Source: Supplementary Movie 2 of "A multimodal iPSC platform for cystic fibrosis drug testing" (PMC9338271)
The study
The authors turn human induced pluripotent stem cells (iPSCs) from people with and without cystic fibrosis into airway epithelial cells, grown as 3-D spheroids or as flat cultures at an air-liquid interface, and use them to measure function of the CFTR anion channel and its response to drugs.

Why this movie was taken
It is part of the basic description of the flat cultures. Airway basal cells sorted for NGFR were seeded on a porous insert and differentiated with medium below and air above. The line is Phe508del #2 (clone RC2 204), homozygous for the Phe508del CFTR variant. The live culture was filmed 14 days after air exposure, at 4x on a Keyence BZ-X700 microscope. It is a single greyscale view that looks like transmitted light, with no fluorescent marker mentioned; no drug treatment is stated for this culture. Frame interval, playback speed and scale are not given, and no clock or scale bar is printed.

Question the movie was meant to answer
Is there any movement in or on the surface of the culture, and if so, what kind and where?

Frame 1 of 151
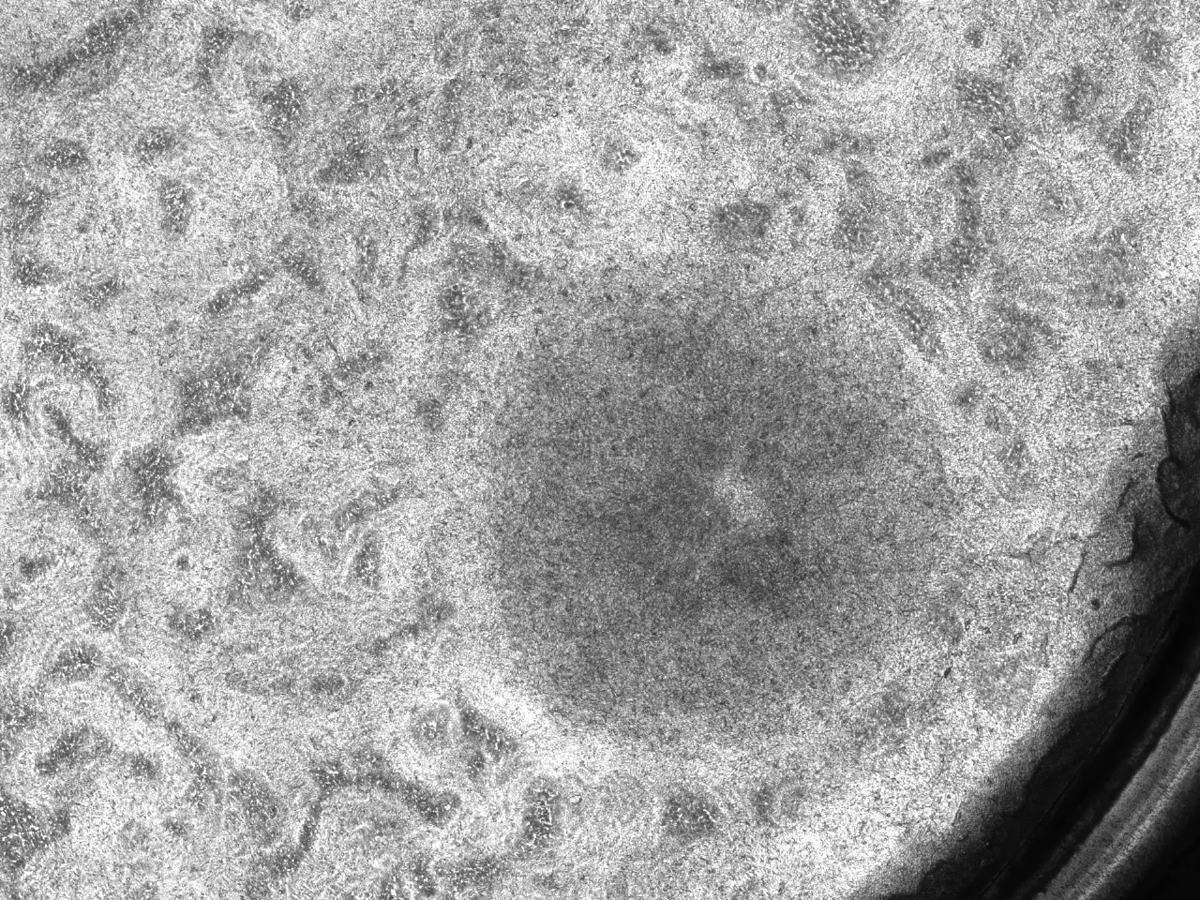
The culture is an airway epithelium rebuilt from patient iPSCs: NGFR-sorted basal cells sit on a porous insert, fed from below and exposed to air above. In airway cultures generally, basal cells in this setting give rise to secretory cells, which release mucins, and multiciliated cells, whose cilia beat several times a second and push the overlying liquid and mucus. CFTR normally secretes chloride and bicarbonate across the apical membrane, keeping that layer hydrated. Phe508del CFTR misfolds and mostly fails to reach the membrane, so two mutant copies should leave little channel function, but the defect does not remove the ciliary motor. The movie therefore asks whether these cells move their surface, and where.

At day 14 the epithelium forms a continuous, densely grained sheet reaching close to the insert wall, with no obvious bare gaps. It is uneven: winding darker patches with bright speckles run through paler tissue, probably folds or differences in thickness or cell composition. A broad, round, darker zone with a diffuse border may be pooled mucus or liquid, or a thickened or raised region; shading from a curved liquid surface could look similar. Individual cilia cannot be resolved at 4x, and one frame cannot show beating, so ciliary activity remains open.

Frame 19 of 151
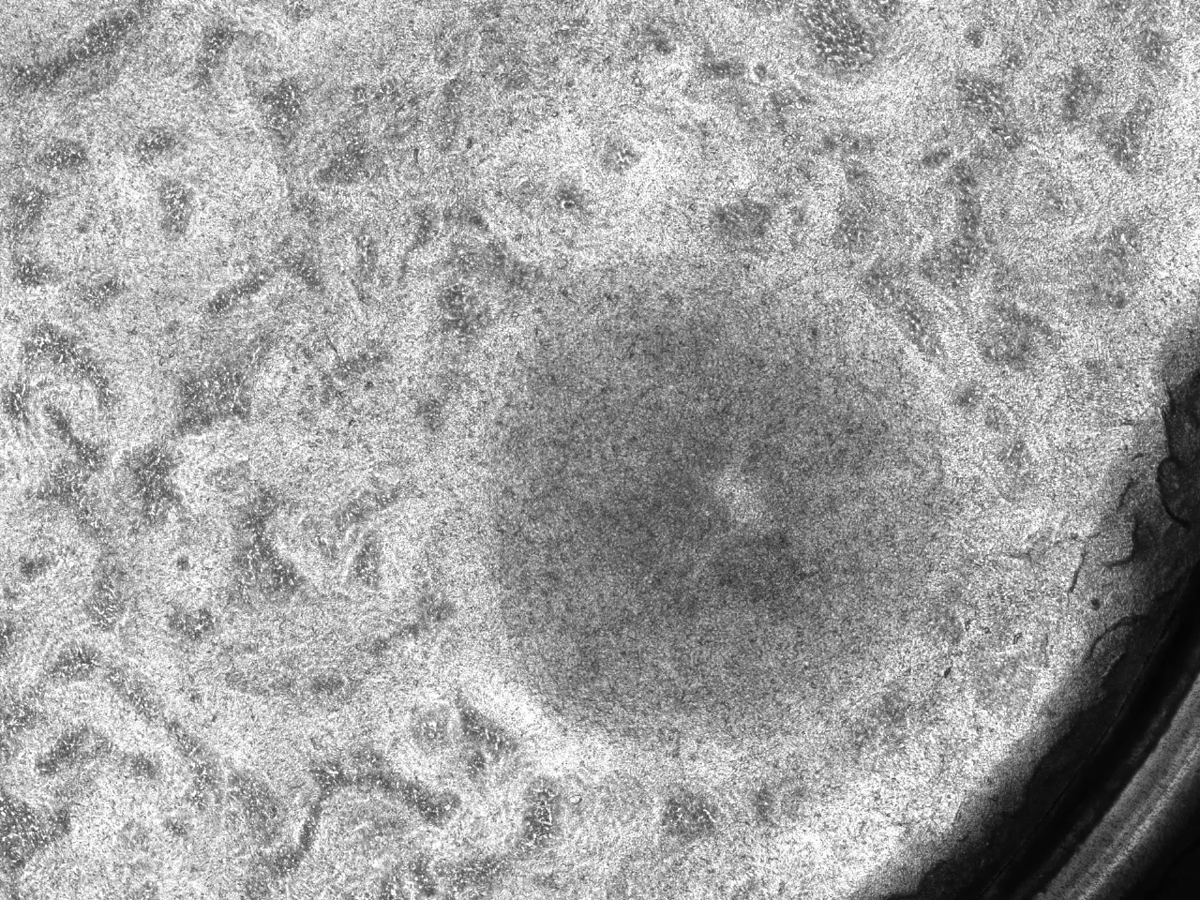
The culture is carrying its surface layer in a circle. Inside the broad round zone, dark specks and short strands all shift clockwise as filmed, along arcs centred close to the pale spot, by about 2 degrees since the first frame. Nearly every speck that can be followed moves this way and none moves the other way, with no inward or outward drift. That is directed rotation, so the zone is best read as a turning layer of mucus with trapped debris rather than a raised part of the tissue.

The epithelial sheet beneath and around it holds still. The winding darker patches, their bright speckles and the tissue beside the insert wall keep their places, so the cells are not migrating or contracting. In other airway cultures, cilia beating in a circular arrangement turn mucus like this, in a pattern called a mucus hurricane [PMC4975472, PMC5799192]. Cilia are the likely drive here too, but they cannot be resolved at 4x.

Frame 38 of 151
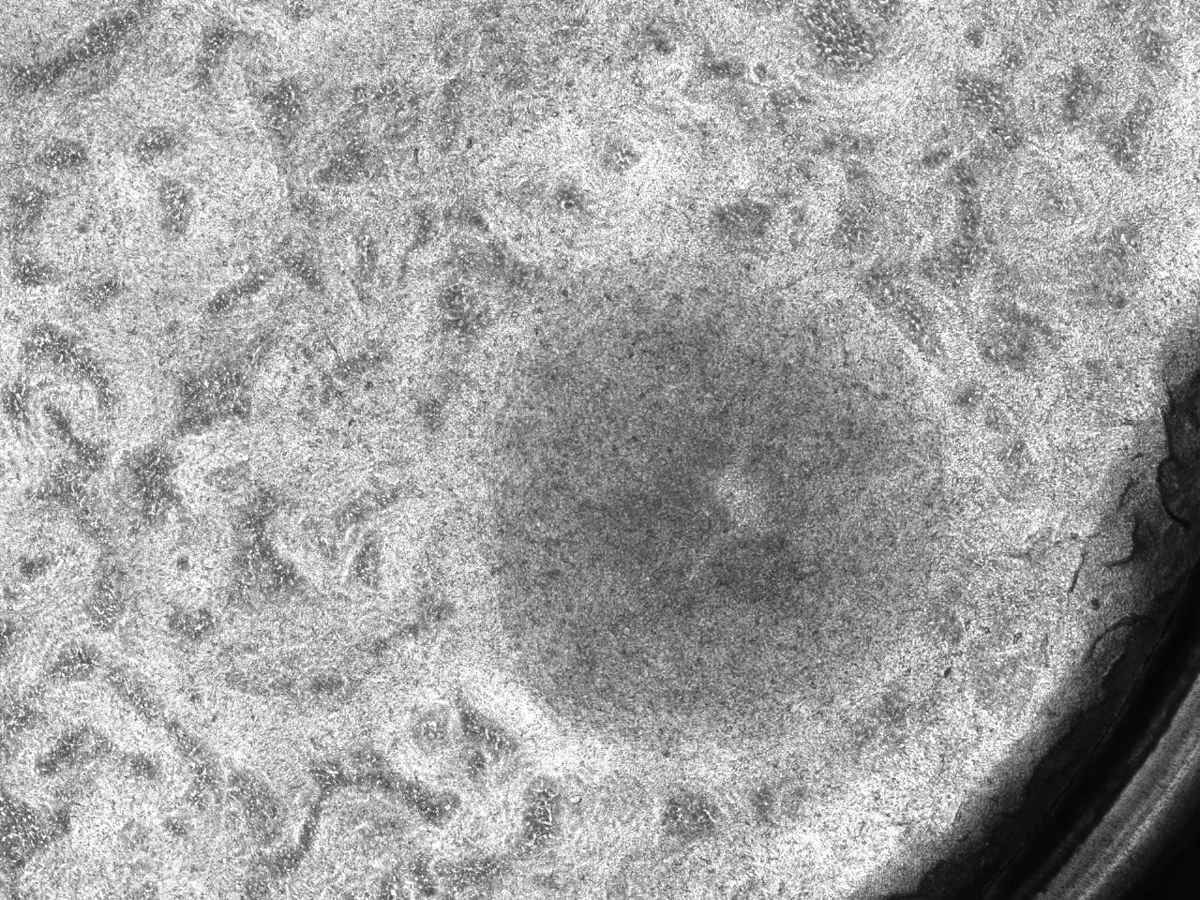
The mucus layer keeps turning clockwise, by a further 2.3 degrees, while the epithelium stays put. The layer moves almost as one piece: specks near the rim travel farther than those near the middle, but inner and outer rings turn through the same angle. That is rotation as a rigid disc, not a whirlpool with a faster core. In primary bronchial cultures mucus also often turns at constant angular speed, which lets it move without being sheared internally [PMC5799192].

Two layers therefore lie over each other in the zone. The tissue gives a fixed fine grain, and the mucus carries specks and strands across it, so the fixed grain can hide the motion at a glance. The thin pale streak beside the centre moves with the disc and is probably a strand of mucus. Passive settling or drainage would not drive such an even rotation; a ring of aligned ciliary beating would, although the beating itself is not visible.

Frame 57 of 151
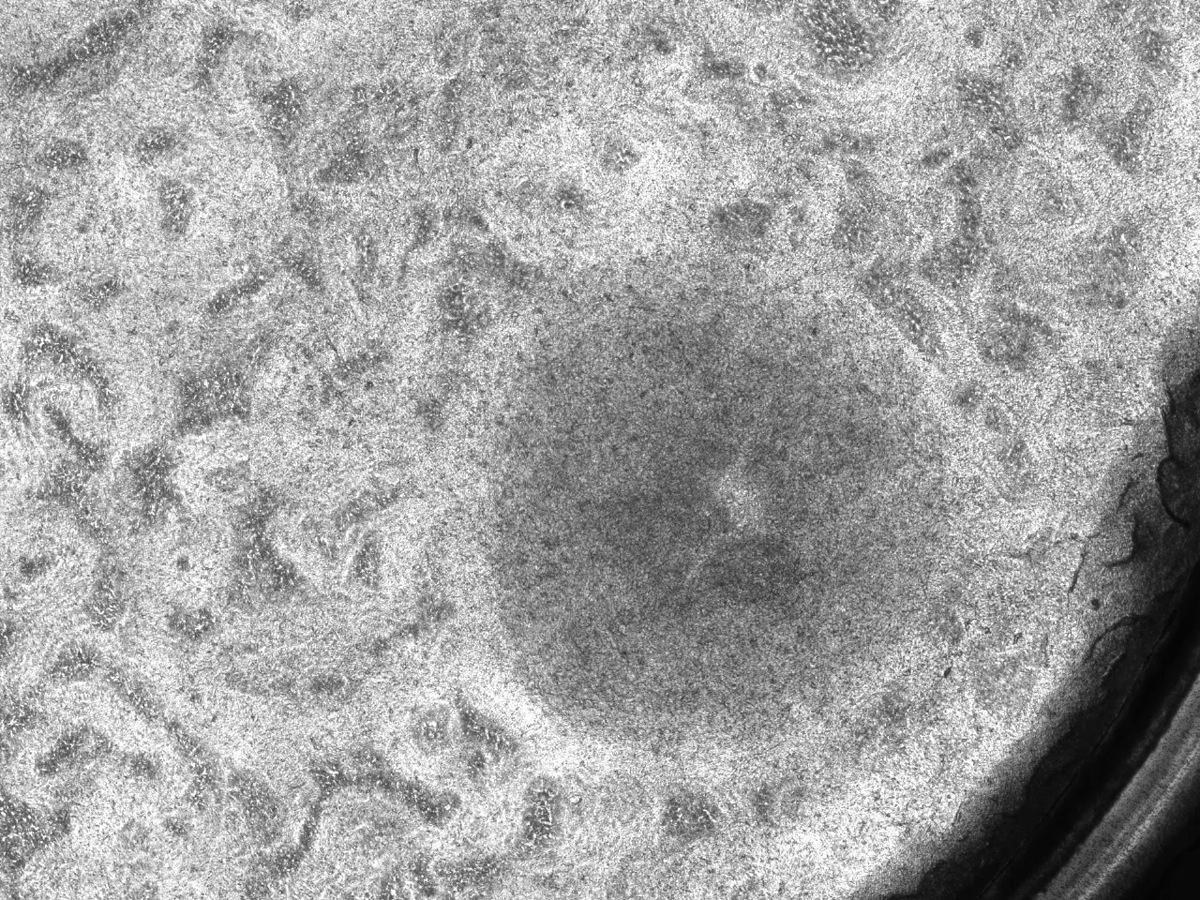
The disc turns another 2.2 degrees clockwise at an unchanged pace, so the drive beneath it is steady. Specks follow arcs without drifting toward the rim or the centre, and the zone neither spreads nor shrinks. The mucus therefore circulates in a closed loop: it is transported, but is carried nowhere else in the culture and not off toward the insert wall.

Motion stops sharply at the rim, and the surrounding sheet shows no detectable flow. The boundary probably marks the edge of a patch of cilia with circular order, or the edge of the mucus they can grip; without seeing cilia, the two cannot be told apart. In other cultures such swirls can occupy only part of the chamber, and larger ones form where ciliated cells are denser [PMC5799192]. The pale centre lies near the pivot, where even a turning feature would barely shift, so its stillness does not show whether it belongs to the tissue or to the mucus.

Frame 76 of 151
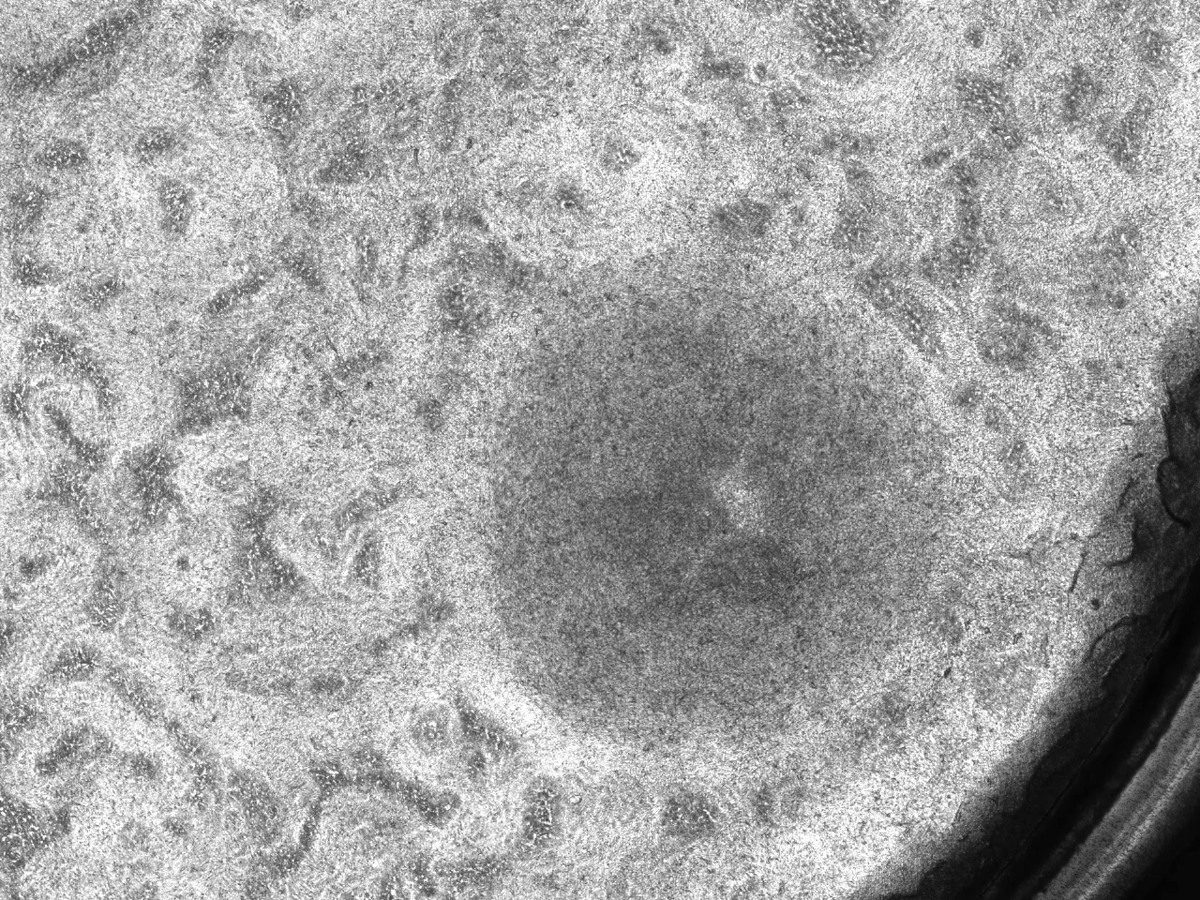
By mid-movie the mucus disc has turned almost 9 degrees clockwise in all, adding about 2 degrees in this interval at the same steady pace. Displacement is therefore accumulating, even though the turn is slow enough to look like mere flicker against the fixed grain of the epithelium. The pale streak and the darkest part of the dark patch have advanced clockwise with the specks, while the winding patches outside have not moved.

The turning matters for the disease model. In primary cystic fibrosis cultures, depleted surface liquid largely abolishes rotational mucus flow, and restoring CFTR brings it back [PMC2705187]. Here a Phe508del culture moves its mucus, so this area must have enough liquid to let the layer slide and enough driving force to turn it. That does not show hydration is normal: neither liquid depth nor real speed can be read, and recent handling or washing of the surface is unknown.

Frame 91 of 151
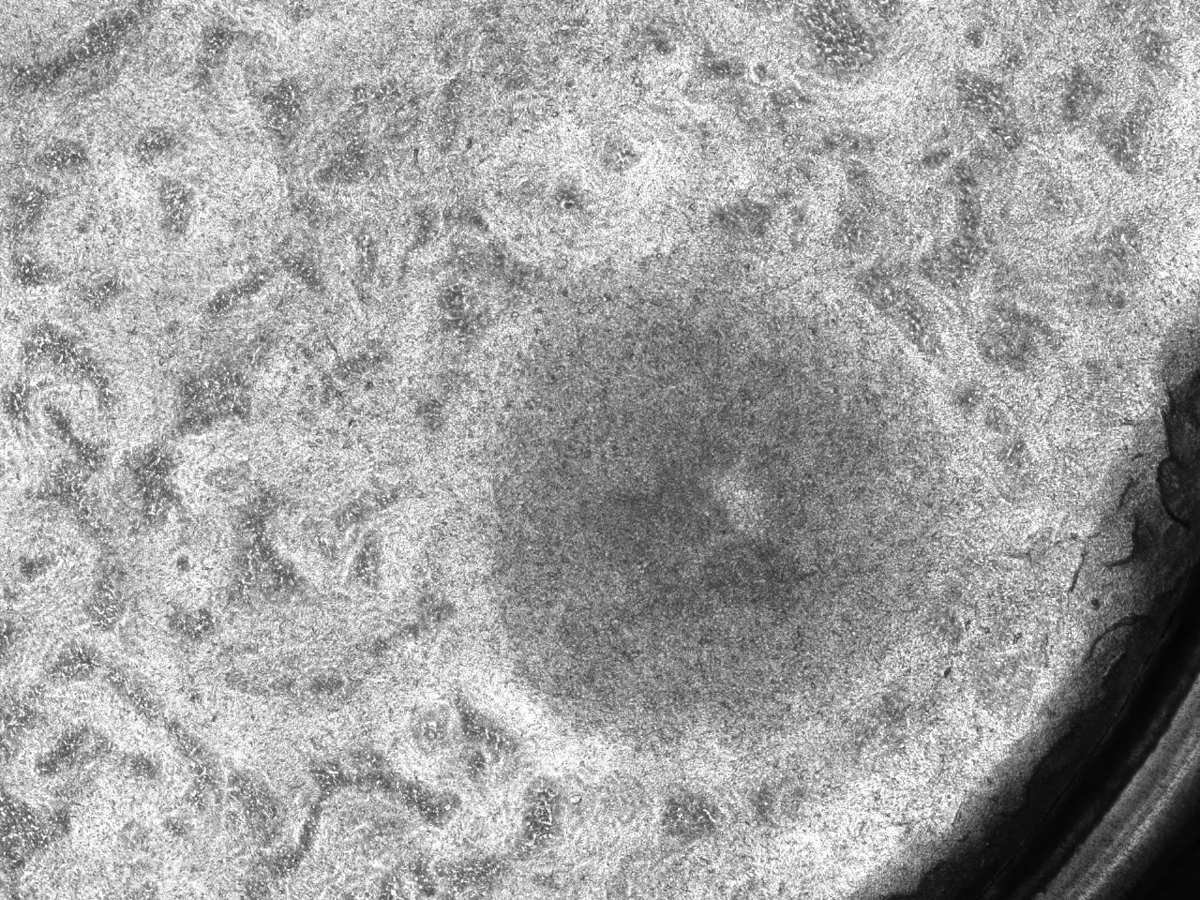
The mucus disc turns about 1.9 degrees more, as expected for this shorter interval, so its pace is still constant. Specks that can be followed over a long run keep to clockwise arcs, and the disc keeps rotating as a unit rather than tearing into separate streams. Mucus is a gel, and its cohesion probably lets cilia spread across the zone push it as one body.

The dark patch mixes two things. Its darkest part has swept clockwise with the layer and is probably denser mucus or debris, whereas part of its shading and a small dark spur pointing toward the insert wall stay put and probably belong to the tissue. The fixed spur does not argue against a turning disc; the mucus simply passes over it. The epithelium around the zone still shows no migration, contraction or second current, so visible transport is limited to this one swirl.

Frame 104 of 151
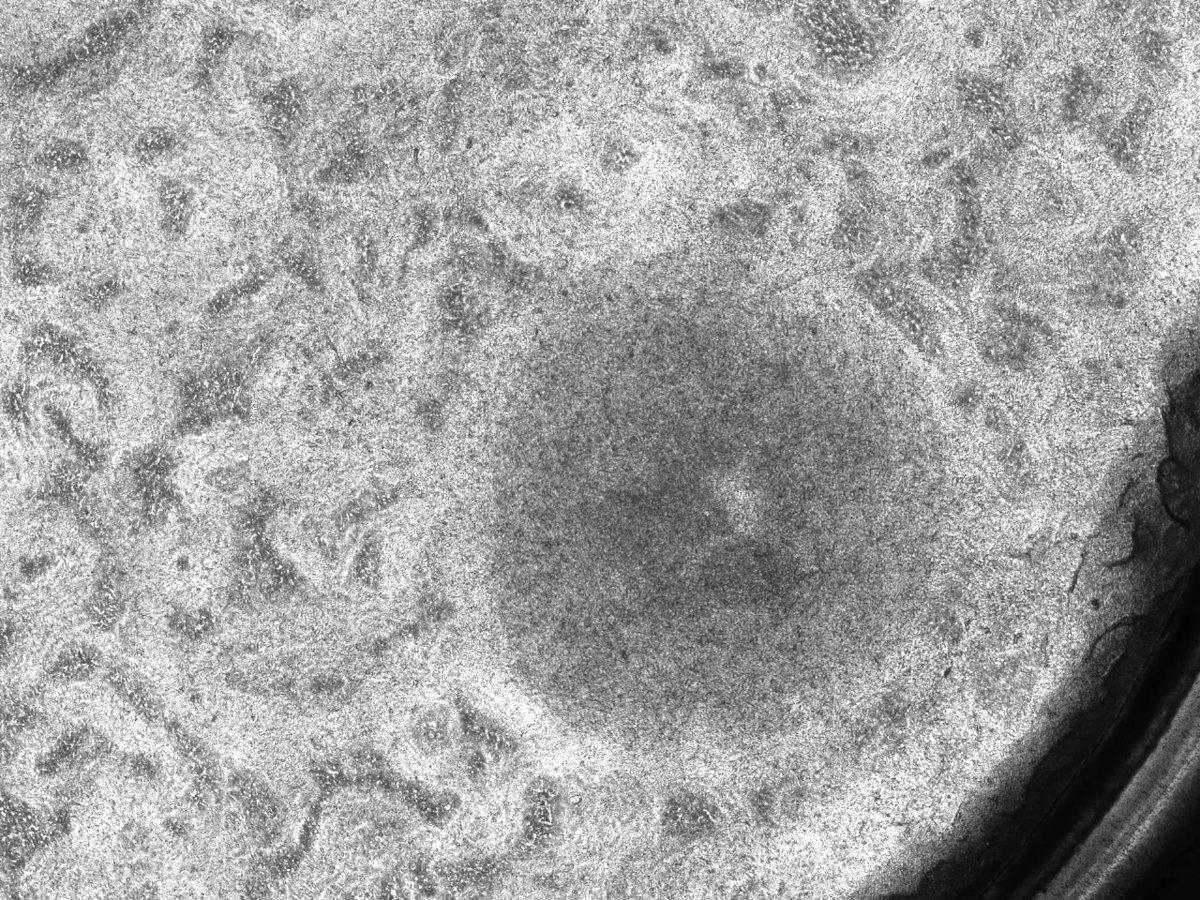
The mucus disc advances about 2.2 degrees clockwise, but unevenly. It makes two sudden steps of about 0.7 degrees each near the start of the interval, with the whole disc stepping together, and then creeps. Missing and then repeated recorded frames explain this better than biology: cilia would not be expected to jerk the entire layer forward and then stop it, and later frames in the interval change little or hardly at all.

The small dark speck in the zone is mucus or debris riding on the disc. It moves clockwise by about a degree after the jumps and then slows with the rest of the layer, rather than sitting fixed on the tissue. The direction, the pivot and the rim of the swirl are unchanged, and the epithelium outside stays still through the same steps, so neither the culture nor the camera shifted. The drive beneath the mucus has probably remained steady.

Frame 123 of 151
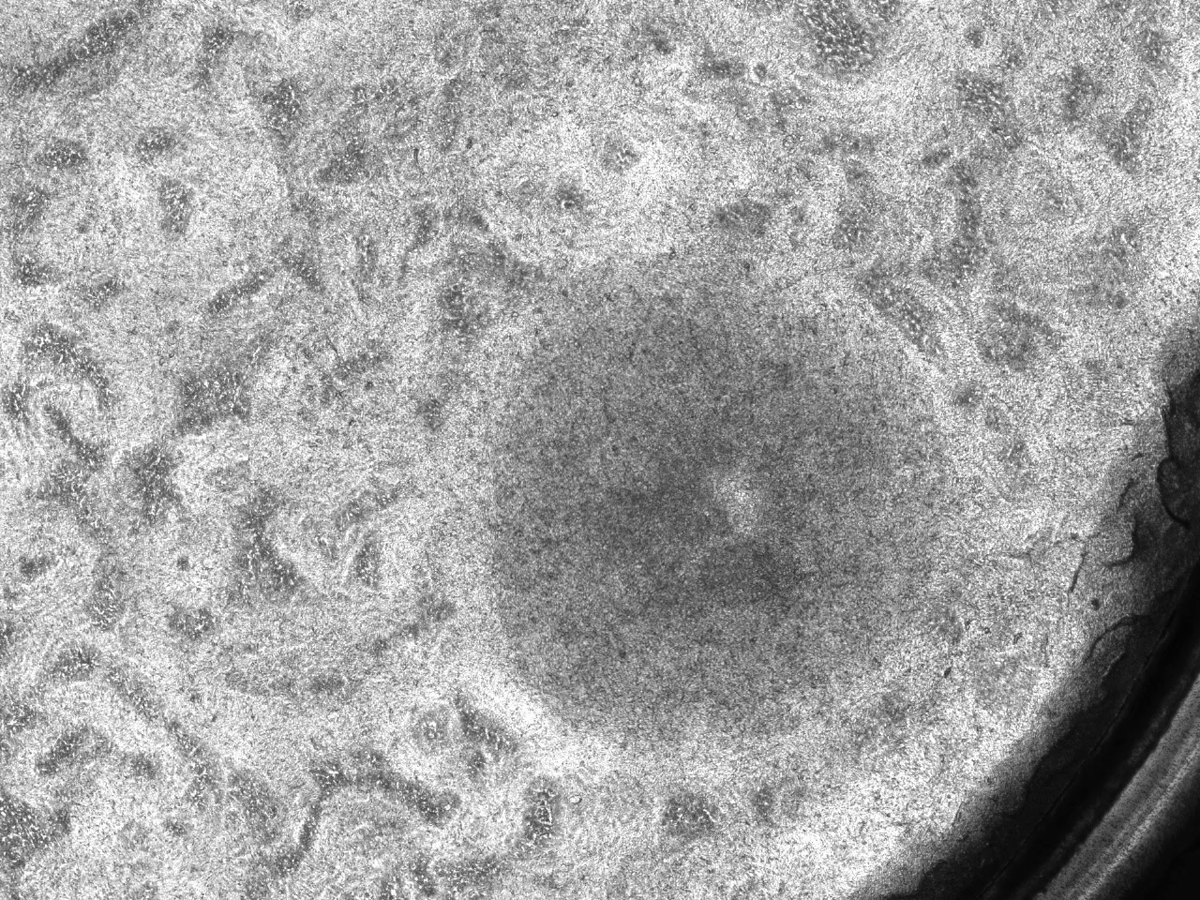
The mucus disc keeps turning clockwise, but shows only about 1.3 degrees over this interval. The slowing is probably not biological: many frames in the first part are exact repeats of the one before, and the usual pace returns once the repeats end. Averaged over this interval and the uneven one before it, the turn stays close to its earlier rate, so there is no sign that the mucus stalled or the cilia tired.

Specks in the zone, including the small dark one followed earlier, creep along the same arcs without moving inward or outward. That speck loses contrast, but while it can be followed it is carried with the layer. The surrounding epithelium holds its arrangement. A Phe508del surface that had dried out should grip its mucus and stop the rotation; this one keeps it mobile, though the movie does not show why.

